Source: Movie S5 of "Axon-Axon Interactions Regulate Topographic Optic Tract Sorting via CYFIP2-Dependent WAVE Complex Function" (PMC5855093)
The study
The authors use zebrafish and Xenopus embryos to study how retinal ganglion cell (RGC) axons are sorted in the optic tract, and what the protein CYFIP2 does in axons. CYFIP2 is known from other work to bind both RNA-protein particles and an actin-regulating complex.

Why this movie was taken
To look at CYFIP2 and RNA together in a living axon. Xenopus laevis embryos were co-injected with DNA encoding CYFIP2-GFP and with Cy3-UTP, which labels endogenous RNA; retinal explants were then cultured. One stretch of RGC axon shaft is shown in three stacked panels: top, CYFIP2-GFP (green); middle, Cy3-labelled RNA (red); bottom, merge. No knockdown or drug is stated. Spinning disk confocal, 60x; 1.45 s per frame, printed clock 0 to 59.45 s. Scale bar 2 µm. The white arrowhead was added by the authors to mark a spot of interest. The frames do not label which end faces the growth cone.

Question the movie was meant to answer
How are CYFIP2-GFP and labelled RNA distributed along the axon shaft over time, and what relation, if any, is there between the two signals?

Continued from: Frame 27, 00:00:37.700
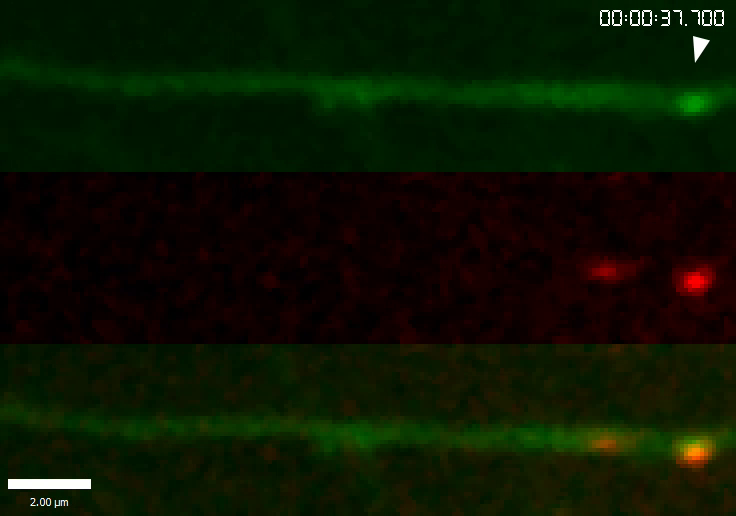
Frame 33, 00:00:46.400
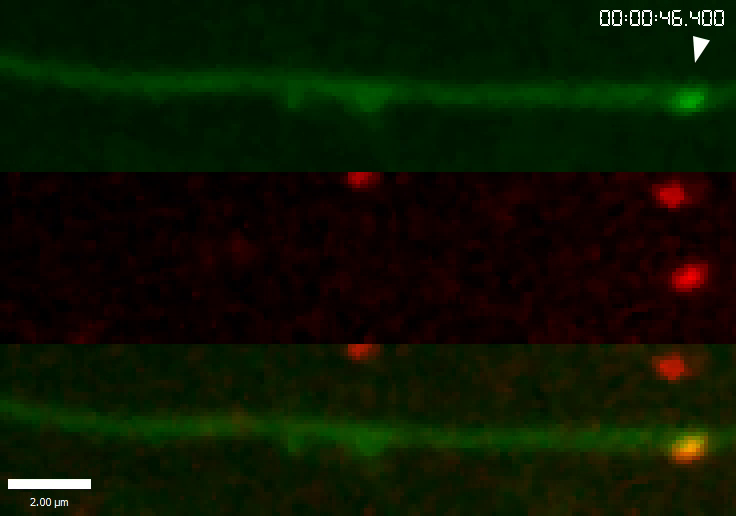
The CYFIP2 punctum and its RNA granule stay stalled together, both remaining within about 0.3 µm for the whole 8.7 s with overlapping centres. Persistent overlap without fast movement fits one particle imaged in sequence, though two tightly linked particles remain possible. A motor held in check or local tethering could explain the stall.

The shaft itself is not blocked. The dimmer opposing RNA granule runs on for about 13 µm in four nearly equal steps (2.1-2.4 µm/s), passing the swelling without pausing and leaving the stretch after 43.5 s. That uninterrupted track supports the earlier fast readings and motor transport, probably on microtubules. With no CYFIP2 peak, it again shows selective association.

The two CYFIP2-containing protrusions at the swelling part company. The older one slides another 0.8 µm backward, at roughly 0.1 µm/s, and becomes a small separate bump, while the newer one holds its place and enlarges into the main protrusion. One sliding while its neighbour and the cargo stay put excludes drift of the whole axon. Actin-based remodelling is plausible, but diffuse CYFIP2 may simply fill their volume. RNA spots outside this axon come and go, their source still unknown.

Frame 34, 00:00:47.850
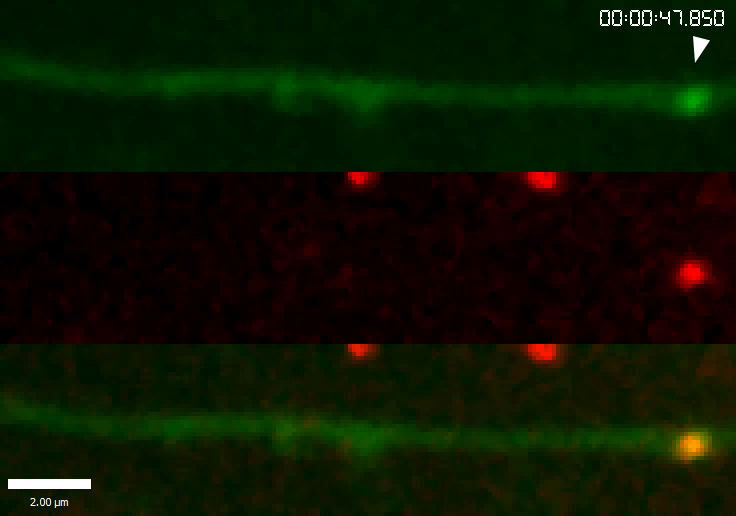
The CYFIP2 punctum and its RNA granule remain stalled together: each shifts only about 0.1 µm, within jitter, and their centres still overlap. The pause is now about 13 s long, well beyond the earlier shuttling stop. Tethering or balanced motors could hold the cargo, but this frame does not distinguish them. No other RNA granule stands out on this stretch of shaft, so nothing is competing with or joining the pair.

Outside the axon, one RNA spot stays put, while another near the stalled pair disappears and a brighter one appears about 3.1 µm away. If these are the same granule, it moved at about 2.1 µm/s, matching the fast opposing traffic in this axon and supporting transport in a neighbour; the brightness change leaves replacement by a different granule possible.

The older CYFIP2-containing bump creeps on, about 0.15 µm farther from the pair while the main protrusion shifts no more than 0.1 µm. Its slide therefore continues at the same rate of roughly 0.1 µm/s.

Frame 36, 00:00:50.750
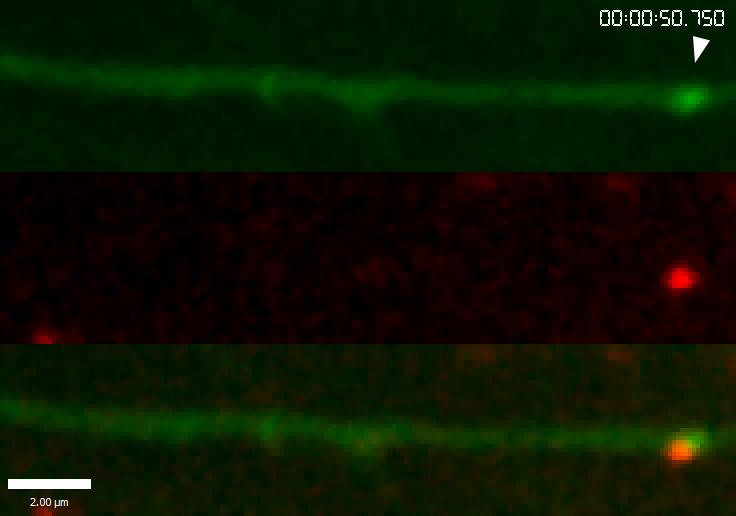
The CYFIP2 punctum and its RNA granule remain in the same prolonged stall, but begin to shift slightly back toward the swelling. CYFIP2 and RNA both hold position until 49.3 s; then CYFIP2 moves back about 0.2 µm and RNA about 0.35 µm, leaving RNA ahead in that direction and about 0.2 µm farther to one side of the shaft. The backward step with RNA ahead fits one particle imaged in sequence. The sideways offset would also require motion across the shaft, so two linked particles pivoting against each other remain possible. A loose tether or opposing motor could allow this; it is too small to call a reverse run.

The older CYFIP2-containing bump continues its slow slide, about another 0.3 µm away from the main protrusion, which holds its place. The steady 0.1 µm/s, far below the speed of the RNA granules, suggests gradual remodelling of the axon's edge rather than motor-driven cargo.

Outside this axon, both bright RNA spots vanish by 50.75 s, without a traceable path, which weakens my earlier link between them and directed transport in a neighbour.

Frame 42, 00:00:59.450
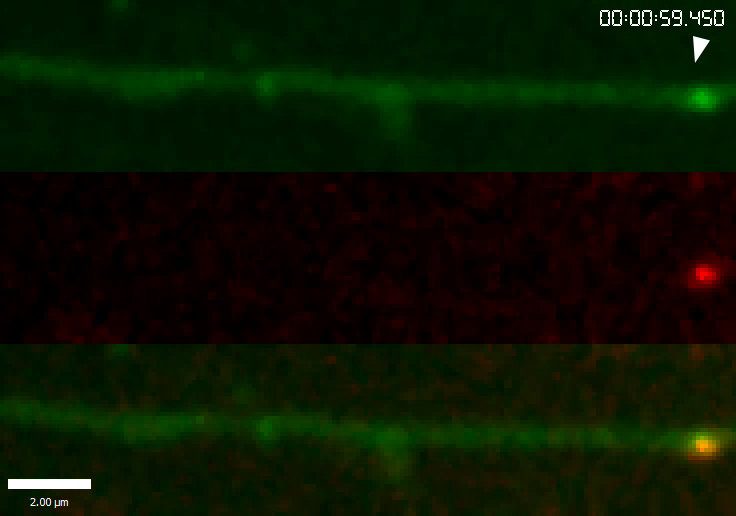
The CYFIP2 punctum and its RNA granule end the movie still together, after a stall of more than 20 s that may be starting to loosen. The RNA regains its small backward step while CYFIP2 stays put. Then, in the final 1.45 s, both move about 0.3-0.4 µm in their original direction, away from the swelling. Their centres end within about 0.1 µm, so the earlier sideways offset was not a lasting split. A motor may be pulling again, but one short step does not establish a new run.

Across the minute, this pair's repeated shared running and pausing makes chance overlap unlikely. It supports CYFIP2 travelling with RNA on this cargo, as one particle or two tightly linked ones.

The newer, main protrusion at the swelling now slides about 0.7 µm toward the pair and lengthens, while the older bump nearly stops. The two have therefore moved apart in opposite directions along the same shaft. Actin-based remodelling is plausible, but the CYFIP2 there may simply fill the protrusions, and its actin role was not tested.

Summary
The axon moves RNA along its thin shaft as separate granules. Each run, pause and reversal probably reflects motors gripping and releasing microtubules. CYFIP2-GFP forms a faint pool throughout the shaft, a diffuse accumulation at a swelling, and one compact punctum that overlaps an RNA granule.

This pair covered about 14 µm in one direction; which end faces the growth cone is not marked, so the direction cannot be named. It ran at about 1 µm/s (2.9-4.35 s), shuttled in place until 11.6 s, then ran toward the swelling. Gaps of more than 1 µm opened at 14.5 and 17.4 s, but closed again. The pair passed the swelling by 21.75 s, slowed by 29 s, and stalled from about 31 s to the end, with only small shifts.

Other RNA granules had no CYFIP2 peak. One early granule moved the same way as the pair; several ran the opposite way, the clearest at 2.1-2.4 µm/s before 43.5 s. The shaft therefore carries bidirectional RNA traffic, although some identities were uncertain where granules crossed. Meanwhile the swelling put out a thin process, and two protrusions later crept apart there.

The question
This movie answers the question partly. CYFIP2-GFP is mostly spread through the shaft, whereas labelled RNA is concentrated in moving granules. One CYFIP2 punctum and one RNA granule repeatedly ran, paused and stepped back together, clearest at 0, 13.05, 21.75, 29 and 59.45 s. Chance overlap is unlikely, so this supports CYFIP2 travelling with RNA. The association is selective: an early granule with RNA as bright as the pair's carried less than a tenth of the pair's CYFIP2 excess, though small amounts could be hidden in the pool.

The brief gaps fit one moving particle imaged in sequence: over the whole movie CYFIP2 best matches the RNA's path about 0.7 s, half a frame, earlier. The imaging order is inferred, and two linked particles remain possible. One pair cannot show how common this is, whether binding is direct, which RNA is carried (in this system the labelled UTP enters both ribosomal and messenger RNA [PMC6333918]), or whether CYFIP2 drives transport.

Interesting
1. *Different transport behaviour.* The CYFIP2-RNA pair moved in stops and starts, while dimmer opposing granules without CYFIP2 peaks ran faster and more steadily. CYFIP2 need not be the cause: the early bright granule also paused and ran at about 0.9 µm/s without a CYFIP2 peak. In other axons of this cell type, brighter RNA granules move more slowly on average, and fast and slow classes occur in both directions [PMC6333918], so RNA load may matter more. I am fairly sure of the contrast here, but not of its cause. Many tracks in axons of known polarity, sorted by RNA brightness and with kinesin or dynein inhibited, would test this.

2. *A stall in an open shaft.* The pair stayed nearly still for over 20 s while another granule passed it at about 36 s. This may be local anchoring or balanced motors, perhaps at a site of translation. In retinal axons in vivo, RNA granules dock for more than 10 s where new protrusions then emerge [PMC5563073], and late endosomes, which can carry RNA, pause at mitochondria [PMC6333918]. No protrusion emerged at this stall before the movie ended. The stall is certain; its purpose is a guess. Longer imaging with actin, mitochondrial, late-endosome and nascent-protein markers would help.

3. *CYFIP2-containing protrusions that creep along the shaft.* From about 22 to 51 s one protrusion slid roughly 3 µm backward at about 0.1 µm/s, with a short pause; a second rose beside it from 36 s and later slid about 0.7 µm the other way. Their opposite movements are not whole-axon drift. Local actin remodelling is plausible, with low confidence, because CYFIP2 may merely fill their volume. A cytoplasmic volume marker, an actin reporter and a CYFIP2 mutant unable to bind its actin-regulating complex would distinguish these.

